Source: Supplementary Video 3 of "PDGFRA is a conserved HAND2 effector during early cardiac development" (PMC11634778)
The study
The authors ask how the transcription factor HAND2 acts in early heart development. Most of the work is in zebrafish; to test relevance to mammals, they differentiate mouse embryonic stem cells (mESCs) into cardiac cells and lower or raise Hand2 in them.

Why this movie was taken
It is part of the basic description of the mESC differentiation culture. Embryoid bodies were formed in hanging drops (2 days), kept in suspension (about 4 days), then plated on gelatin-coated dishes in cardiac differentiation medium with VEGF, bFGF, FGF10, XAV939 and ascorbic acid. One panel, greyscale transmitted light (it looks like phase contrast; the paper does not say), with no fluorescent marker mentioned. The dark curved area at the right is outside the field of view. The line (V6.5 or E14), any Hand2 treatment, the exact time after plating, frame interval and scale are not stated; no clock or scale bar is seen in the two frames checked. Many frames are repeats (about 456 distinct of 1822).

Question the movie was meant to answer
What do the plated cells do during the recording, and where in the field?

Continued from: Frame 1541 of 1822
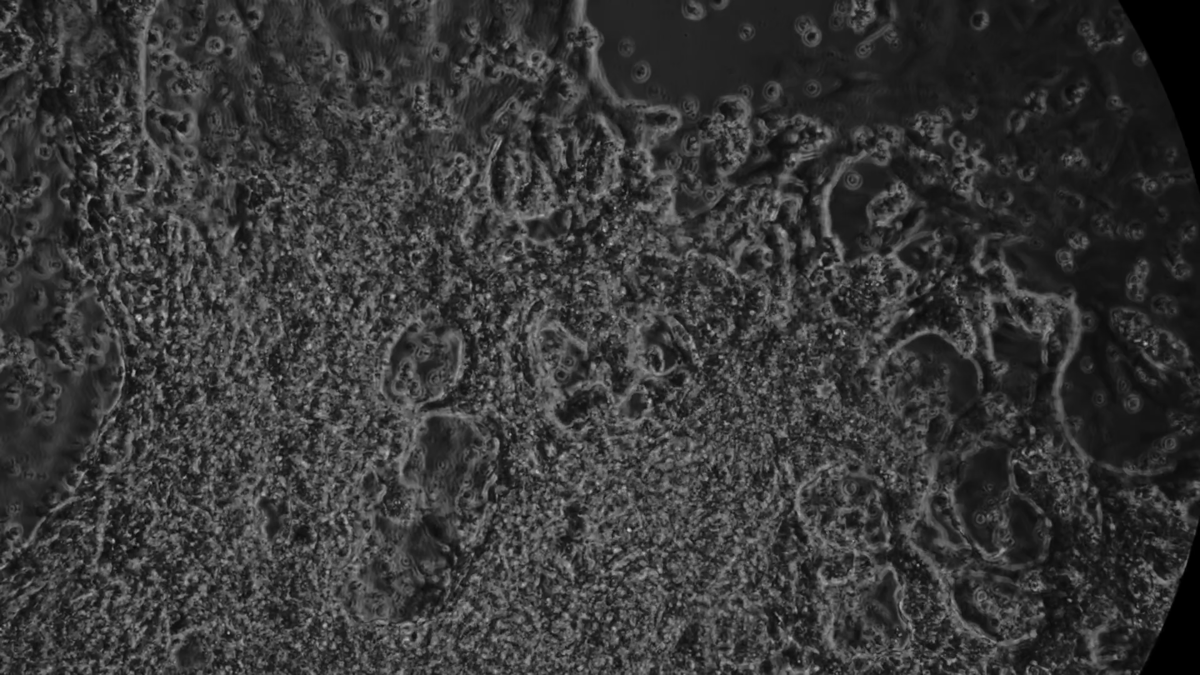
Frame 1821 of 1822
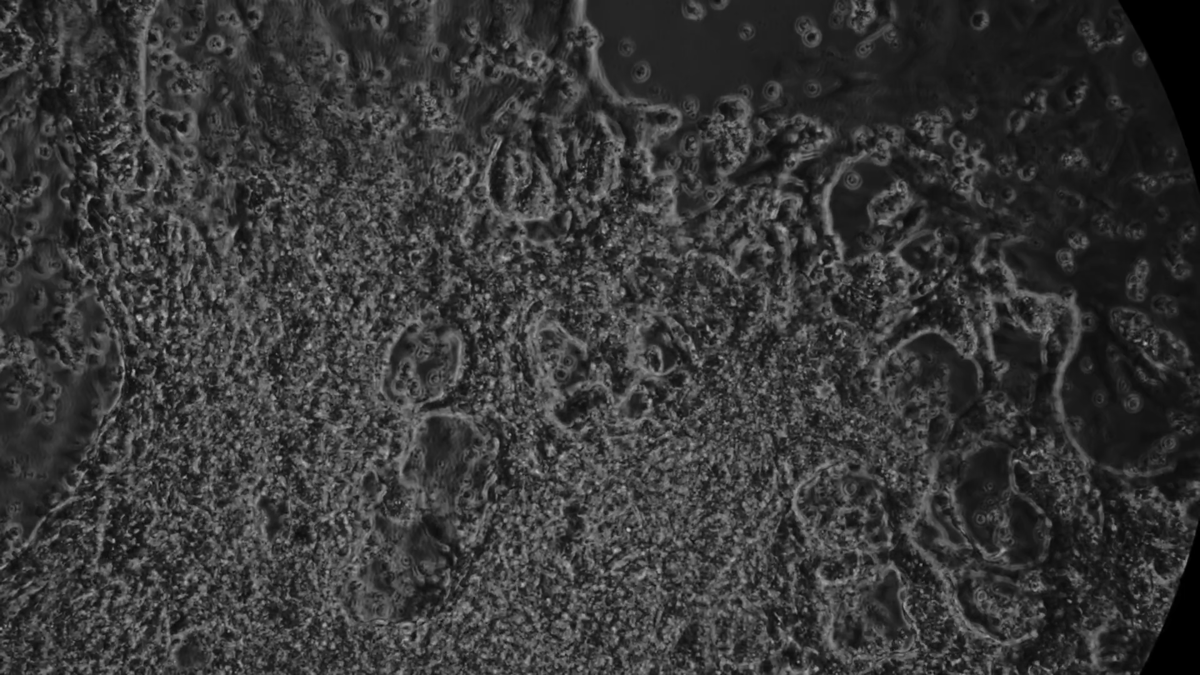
The sheet is still beating as the recording ends, with the same regional order. At frame 1821 the leading sheet beside the gap is near rest, the upper cords have almost relaxed and are open again, and the cords toward the margin and the far edge are in the last part of their contraction. The movie therefore stops late in a beat.

Across the recording about 54 waves pass. The interval between them lengthens slightly, from about 33.2 to 34.1 frames, a slowing near 3% if the frames are evenly timed. Peak local shortening stays similar. A stable sequence with nearly steady strength fits a persistent pacemaking region, coupled cardiomyocytes and good recovery of calcium after each beat. Small slowing could come from cooling or changing medium during imaging, but neither is reported.

The edge between two cavities near the margin has advanced about one rounded cell's diameter or less overall and now moves little, and a few loose cells have shifted by about the same amount. The outer margin and broad layout persist. Which cells set the pace, and any role of HAND2, remain unresolved.

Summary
Nearly the whole connected mESC-derived sheet beats, as a wave of contraction that crosses the field in the same order each time, so it very probably contains functional cardiomyocytes in several coupled regions. In such cells, depolarisation and calcium release drive sarcomere shortening; calcium clearance and elastic recoil restore the tissue. The movie reports only motion.

The dense sheet beside the sparse gap closes in first. Tissue around the smaller central cavities follows about 8 frames later, the upper cords about 12, the cords toward the thin margin and below the cavities there about 16, and the far edge about 22. Local area falls by up to about 4% and then recovers. The first full sequence is seen from frame 17 into the next beat, after a short rest; the movie opens and ends late in a beat.

About 54 beats occur, one per 33 to 34 frames, with a slight lengthening of about 3% and no clear loss of strength. Real time is unknown. Control mESC-derived cardiomyocytes in one study beat about 43 times a minute (PMC4575154); at that rate the recording would span little more than a minute.

A slower change runs alongside. From the early frames a cell or small group edges toward the gap between two cavities near the margin, nearly bridging it by about frame 1541. A few loose cells also shift by about a cell diameter. The broad cavity layout persists.

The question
The plated cells contract spontaneously and rhythmically, and the movie answers both what and where. Contraction, seen as cells drawing together, appears in the sheet beside the gap, the centre, the upper cords, the cords toward the margin and the far edge. Tissue around the paired central cavities moves with little closing in and is probably dragged. Loose cells and cells inside the sparse gap do not follow the beat, and the outer margin moves very little. Frames 17 to 25 show the first sheet contracting; frame 33 shows the centre and cords contracted and the first sheet relaxed. Narrow cord openings are therefore the contracted state. The pacing cells, their electrical activity and HAND2's role are not shown.

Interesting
1. The wave starts from the same side in every beat. One dominant pacemaker group there could explain this, or excitation could enter from outside the field. I am confident of the mechanical order, less so of the electrical one, because contraction order can differ from excitation order in stem-cell-derived cardiac sheets (PMC7511828). Voltage or calcium mapping over a wider field, with pacing from the opposite side, would test it.

2. Tissue just ahead of the wave stretches slightly before it closes in, and a ring-bearing cavity opens as cells beside it shorten. Mechanical pull and electrical coupling could both help pass activity on. I am confident of the stretch, unsure whether it matters for timing. Calcium imaging with a gap-junction blocker, compared with blebbistatin, which stops force while leaving excitation largely intact, would separate them.

3. The slow advance between two cavities covers roughly a cell diameter in about 50 beats. If the beats come at usual rates, this is probably too quick for ordinary crawling, so drift of a loosely held cell, a swelling cyst wall or ratcheting by the beat is more likely; a migrating cell cannot be excluded. I am confident of the displacement, not its cause. Membrane-labelled time-lapse at a known interval, with and without a contraction inhibitor, would help.

